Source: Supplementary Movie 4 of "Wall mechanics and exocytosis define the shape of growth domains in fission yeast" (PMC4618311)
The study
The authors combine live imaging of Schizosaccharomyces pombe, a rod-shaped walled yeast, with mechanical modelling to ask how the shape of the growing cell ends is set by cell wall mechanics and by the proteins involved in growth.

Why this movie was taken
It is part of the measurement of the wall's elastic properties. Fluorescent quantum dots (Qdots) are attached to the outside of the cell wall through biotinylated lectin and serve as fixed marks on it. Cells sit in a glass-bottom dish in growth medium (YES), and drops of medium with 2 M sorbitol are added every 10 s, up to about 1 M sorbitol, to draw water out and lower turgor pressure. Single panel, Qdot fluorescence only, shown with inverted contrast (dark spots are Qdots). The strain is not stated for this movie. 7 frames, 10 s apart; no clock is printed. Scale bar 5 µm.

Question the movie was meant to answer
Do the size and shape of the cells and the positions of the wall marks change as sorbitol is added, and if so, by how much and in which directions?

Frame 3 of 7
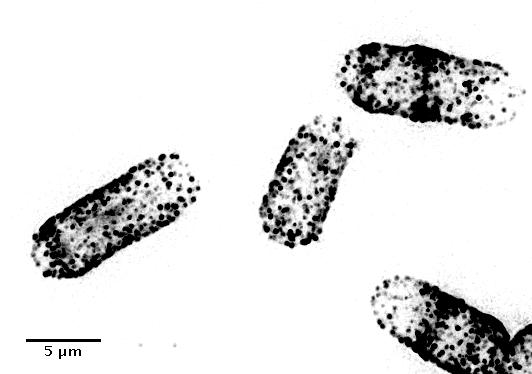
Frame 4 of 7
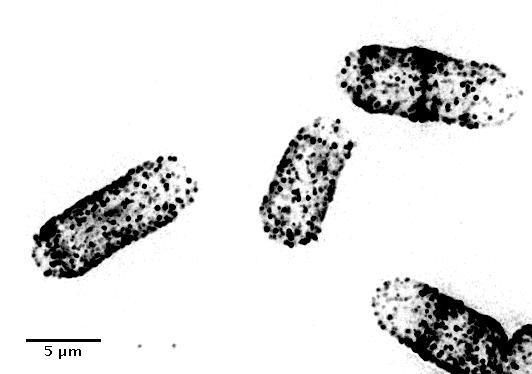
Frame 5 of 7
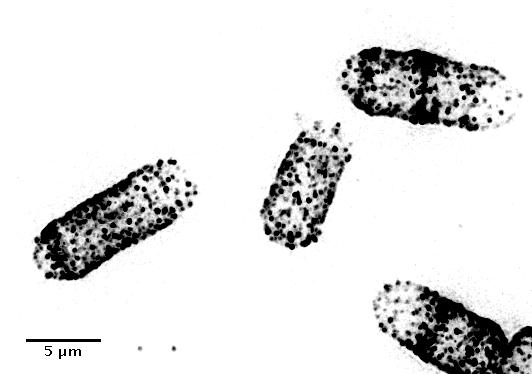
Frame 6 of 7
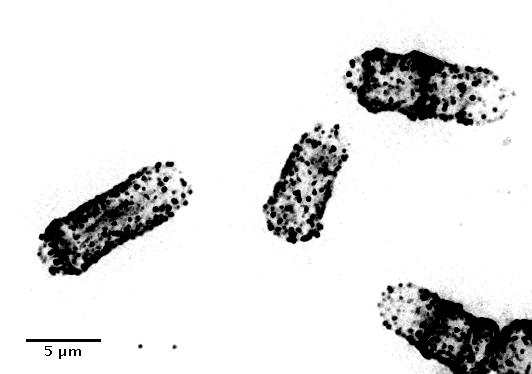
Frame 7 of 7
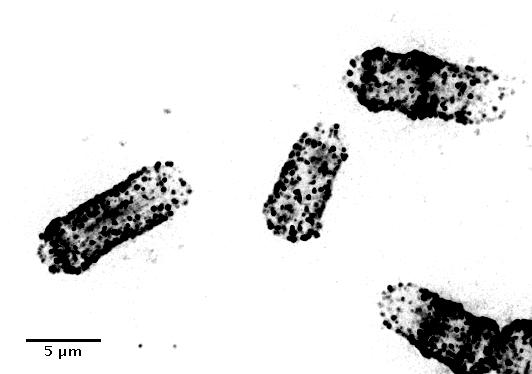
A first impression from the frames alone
Dense bands behave like hoops while the wall between them sinks. At frame 6 both flanks sink between the belt and the shoulder, leaving these Qdot-dense zones as ridges, and the pattern holds at frame 7. The belt already forms a slight bump at frame 1, so the relief is partly pre-existing and deflation accentuates it. Inference: old division scars or overlapping wall are thicker or stiffer and act as hoops, so the wall is not mechanically uniform along the cell. Alternatives are support from the nearby dome, uneven pulling by the shrinking protoplast, or the bulk of a dense Qdot layer exaggerating the outline. The belt itself narrows by about 11-16%, so any extra stiffness there is modest.

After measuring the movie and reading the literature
Deflating yeast keeps its bumps while flanks sink
When one fission yeast cell was deflated with sorbitol, places where its wall already bulged narrowed about 60-75% as much as the wall between them and stood out as ridges; in three of four cells the starting shape of the wall predicts where this happens, so stiffer bands are not required, though the cause was not tested.

Two limits come first. Nothing here stains scars, septum, membrane or wall thickness, so no cause has been tested. And the belt, half of the original claim, rests on the outline: four tracked dots on it do not show less narrowing.

A fission yeast cell is a pressurised tube, and when sorbitol removes the pressure each part of the wall narrows by as much as it had been stretched. In the upper cell, hoop strain at frame 6 is about 0.13 at the shoulder near one pole, 0.17 at the mid-cell belt, 0.22 between them and 0.20 beyond the belt; frame 7 repeats it. Both flanks sink, the sag growing from about 3 to 5-6 px, and three thresholds agree. Registration of face marks supports the shoulder and only weakly the belt. The change falls between frames 5 and 6, not at frame 5. Belt-plus-shoulder ridges are seen in 1 of 4 cells; some low-strain zone is seen in 4 of 4, near a pole in 3.

Dense marking does not predict low strain: 0 of 4 cells are significant, and signs differ. Starting shape does better. A bulge curved along the cell axis carries less hoop stress, and the supplement's stress formula with a uniform wall predicts the frame-6 pattern in 3 of 4 cells (r 0.83, 0.79, 0.89), also when curvature comes from frame 2 (0.84, 0.75, 0.92). It fails in the lower cell, which is cropped and joined to a neighbour and where dense marking fits better. The match weakens to 0.54-0.75 when the ends are trimmed, and the small cell fails at the highest threshold. Stiffer bands are thus not required, but not excluded.

Neither account explains the timing. At frame 5, with about a third of the final strain, zones narrow nearly equally. A linear wall of any kind should already show the pattern; the measured slope is below the proportional value at all thresholds in 3 of 4 cells, clearest in two. Strain stiffening, uneven pre-stretch or the protoplast pulling on the flanks would all do this, and one abrupt step cannot separate them.

The paper shows the pole version: Fig. 2a and 2e have a flared ring, roughly 0.10 against 0.22 in the shaft by my reading, and a homogeneous shell, assumed for simplicity, fits it. What remains is the belt in one cell, the strain map in four, and its timing. The observation is real; the hoop reading is undecided. A scar stain, EM wall thickness and finer sorbitol steps would decide.

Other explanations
1. Stiffer or thicker dense bands as hoops, about 20%. FOR: belt and shoulder strain less in the upper cell; in the lower cell, where geometry fails, low strain sits on the dense band (density beta -0.42 to -0.74). AGAINST: strain against density r=-0.40, -0.01, +0.63, -0.59 in upper, left, small, lower; low-side shift fractions 0.24, 0.48, 1.00, 0.14, so 0 of 4 significant. With 10% less axial noise handling the left and small cells are +0.33 and +0.43. Qdot density is not a stiffness stain. A stiff band could also be bulged, so not excluded.
2. Strain-stiffening or uneven pre-stretch, or the protoplast pulling the flanks in at the last step, about 20%; may act together with the best account. FOR: contrast appears only at 5>6, when the waist narrows 12% in one frame. If responses were proportional, the slope of relative frame-5 strain on relative frame-6 strain would be 1; it is 0.22-0.35 upper, -0.22 to -0.01 lower, 0.41-0.66 left, below 1 at all three thresholds in 3 of 4 cells. AGAINST: small cell inconclusive (0.32-0.50, intervals past 1; 0.92 at the failed threshold); no membrane marker; one abrupt step.
3. Hidden septum propping the belt, about 5%. FOR: mid-cell place. AGAINST: no septum channel; cannot explain the shoulder.
4. Dome support of the shoulder only. FOR: pole-side low strain in 3 of 4 cells. AGAINST: the other end of the upper and left cells contracts near the shaft value (0.835, 0.856); cannot explain the belt.
5. Halo, threshold or refocus, about 5%. AGAINST: thresholds agree in the upper cell, both flanks move, shoulder confirmed by face marks. FOR: belt not confirmed by dot tracks.

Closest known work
PMC4618311 (opened): nearest. Same experiment; shows the pole flare and reproduces turgid shape with a uniform elastic shell. Left as new: the mid-cell belt ridge (1 cell), the map of strain against position (4 cells) and its uneven course (3 of 4 cells). PMC10274794 (opened, keyword passages only): turgor of fission yeast from osmotic responses; cites Atilgan et al. 2015 for wall stiffness near 50 MPa; no ridges or scars in those passages. PMC5043577 (not opened, abstract only): AFM elasticity patterns in budding yeast mating projections. Atilgan 2015 and wall-thickness studies did not come up in searches, so they are unread and could contain this.

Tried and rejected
Onset at frame 5: rejected. Density as a general predictor: rejected, 0 of 4 cells significant, though the lower cell leans that way. Halo and threshold: rejected for the upper cell. Dot tracking for the belt: 47 of 141 dots survive, 4 at the belt, and they go against it. Axial strain per zone: too noisy. Small cell axial registration was poor, so 0.90 was assumed; sensitivity checked. Movies 2 and 3: no shock. Correction to my first version: it said pole-side shoulders occur in all four cells; it is 3 of 4.

